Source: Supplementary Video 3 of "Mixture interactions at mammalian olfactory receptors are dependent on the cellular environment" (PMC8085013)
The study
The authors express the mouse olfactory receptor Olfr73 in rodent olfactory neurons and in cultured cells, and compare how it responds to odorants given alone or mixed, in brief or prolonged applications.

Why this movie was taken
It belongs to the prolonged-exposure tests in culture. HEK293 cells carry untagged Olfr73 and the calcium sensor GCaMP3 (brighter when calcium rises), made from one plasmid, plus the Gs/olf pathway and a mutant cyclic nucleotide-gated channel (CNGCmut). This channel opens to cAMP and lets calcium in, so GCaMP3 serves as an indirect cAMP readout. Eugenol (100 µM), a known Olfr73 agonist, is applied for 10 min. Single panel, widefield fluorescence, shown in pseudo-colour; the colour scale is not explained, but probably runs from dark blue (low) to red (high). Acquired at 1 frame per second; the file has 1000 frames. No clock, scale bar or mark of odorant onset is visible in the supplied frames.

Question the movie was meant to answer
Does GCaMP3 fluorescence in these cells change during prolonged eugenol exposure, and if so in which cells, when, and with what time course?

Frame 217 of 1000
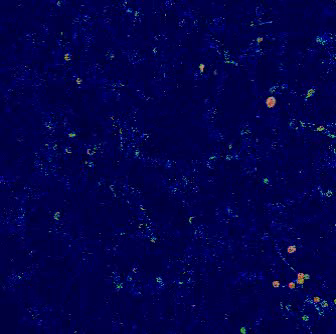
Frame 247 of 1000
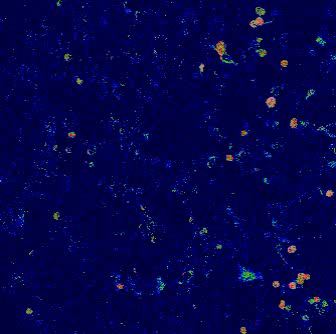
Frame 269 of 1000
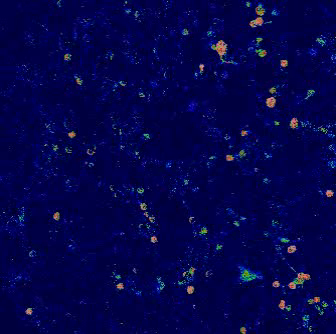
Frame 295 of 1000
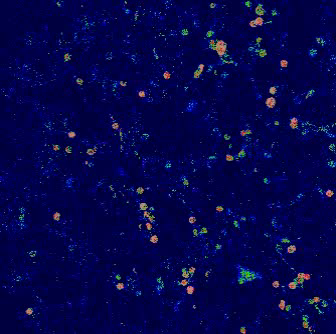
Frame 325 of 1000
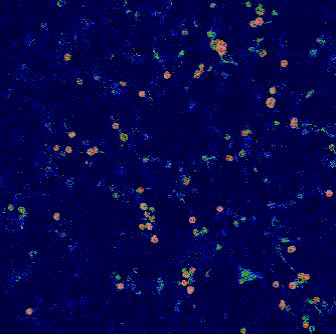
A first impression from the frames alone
Onsets are spread over minutes, but the main fall is nearly shared. Frames and notes: cells fill one after another from about frame 200 to 500, with typical onset roughly 100 s later in the left third than in the right. The main fall begins in the left, centre and right together near frame 700, and late starters do not fall sooner. If fixed cell-to-cell coupling alone set a cAMP threshold, weakly coupled cells should start late and also stop early across the population, and that is not evident. Inference: crossing the threshold upward may be limited by slow cAMP build-up, odorant arrival or receptor supply, while falling is limited by a fast shared step such as washout and phosphodiesterase activity. The cells may alternatively behave with hysteresis, staying on at a cAMP level below the one that first turned them on.

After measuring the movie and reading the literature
Early-lit cells tend to stay lit longer
Cultured cells given an odorant for ten minutes light up one after another, roughly from right to left, and also go dark one by one over five minutes or more, with early starters tending to stop later; the cause was not tested.

When eugenol is given for ten minutes, the cells do not brighten together. In 88 cleaned spots half-rise runs from about frame 207 to 439 (10-90%), the left lagging the right by about 117 s (rho with x -0.67). The same order appears in Movie S4, the same dish with eugenol plus MIEG (rho -0.38, n=40). That half of the observation holds.

The other half does not hold cell by cell. Regional averages do begin to fall near frame 700, after the odour bar in Fig 6B ends at about 690 s. But single cells drop steeply at scattered times from about 700 to past the end of the movie; 15 of 88 never fell. Offsets are at least about as spread as onsets (IQR 174 against 98 s; 108 without the 15).

Late starters also tend to stop sooner: 21 of 29 of the earliest cells were lit at frame 800 against 8 of 30 of the latest, and 28 of 43 against 14 of 45 when split inside thirds of the field. The relation is moderate (rho -0.32), with many exceptions. It is absent in uncleaned spots at half-maximum (-0.09) and mostly not significant once still-lit cells are dropped. It is stable over eight cleaning choices (-0.26 to -0.37) and stronger in S4 (-0.67 and -0.46).

Matched cells keep their rank between movies beyond position: onset 0.57 and offset 0.66 in 27 cells, 0.67 and 0.71 in 33 with a crescent-resistant readout. This is one dish.

The cause is untested. I infer stable gain differences read by a steep sensor, earlier arrival on the right, and unequal decay; a hand-set simulation shows these suffice. The supplement helps: Fig S2B, with the same readout, another receptor and a fast 5-s pulse, shows rises starting close together but unequal falls. So much of the onset stagger probably comes from slow application. Against gain alone, some of the tallest traces there fall fastest, plateau amplitude does not predict onset, and the simulation under-fits the offset spread. Hysteresis is neither needed nor excluded.

The paper plots the 26-cell mean and does not discuss this timing. Expression-driven spread in activation threshold is known in HEK cells for ERK. What is left as new is modest: the onset-offset relation and kept rank in this assay, mainly a caution that the averaged curve mixes delivery, recruitment and single-cell decay.

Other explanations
1. Fast shared fall by washout and phosphodiesterase (first reader): single-cell falls are spread over 300 s. Seen against it. 5%.
2. Cells differing mainly in decay kinetics, with onset set mainly by arrival: fits Fig S2B and spread falls, but the no-gain simulation gives rho -0.06, and onset rank persists after position (0.57, n=27, CI 0.13 to 0.82). 20%.
3. Slow arrival alone, identical cells: cannot give rank beyond position; a smooth position fit explains 59% of onset variance in the 27 matched cells, so it is large but not all. 5%.
4. Hysteresis: not needed (simulation -0.21, offset IQR 97), not excluded, not testable here. 5% as main cause.
5. Left-right expression or density gradient in place of arrival: predicts an offset gradient; rho 0.07 in S3, 0.34 (p 0.035) for fall start in S4. Not excluded as source of the gradient.
6. Display artefact (background subtraction, compressed palette, late edge crescents): median-pixel readout gives the same spread and signs. 5%.

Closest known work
PMC8085013 (source, opened): nearest. Fig S2B already shows unequal single-cell falls with this readout after a short pulse. Left as new: staggered onsets and the late-on/early-off relation in the 10-min application, and rank kept between two applications.
PMC3484110 (opened, passages): in HEK293 cells, variation in protein expression gives a broad spread of ERK activation thresholds, and bimodal responses without bistability. Same reasoning against needing hysteresis; different pathway, no onset-offset timing in the passages read.
PMC7353043 (opened, passages): about half of stromal cells give no cAMP/PKA response, tied to adenylyl cyclase availability; reporter too slow for falls.
PMC5787704 (opened, passages): TGF-beta/SMAD response classes, transient or sustained, set by protein levels; hours, other pathway.
Eight searches found no per-cell onset against offset for an odorant receptor with a CNG channel readout; this is not proof of absence.

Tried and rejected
Drift: at most 0.1 px within S3. Repeated frames: none identical among kept frames. Threshold choice: five levels, uncleaned, rho 0.02 to -0.32; cleaning was chosen after seeing these, so eight cleaning choices were then compared (-0.26 to -0.37, all p at most 0.01). Fixed-threshold correlations are stronger (to -0.82 in one third of S4) but mix in brightness and were not relied on. Crescent residue: median and 30th-percentile pixels (the latter gives -0.29, p 0.03) and both movies with median pixels. Still-lit cells removed from the offset match: 0.55 (n=24) and 0.68 (n=30). Up-down gradient: none (on-y -0.08). Hysteresis and no-gain simulations.

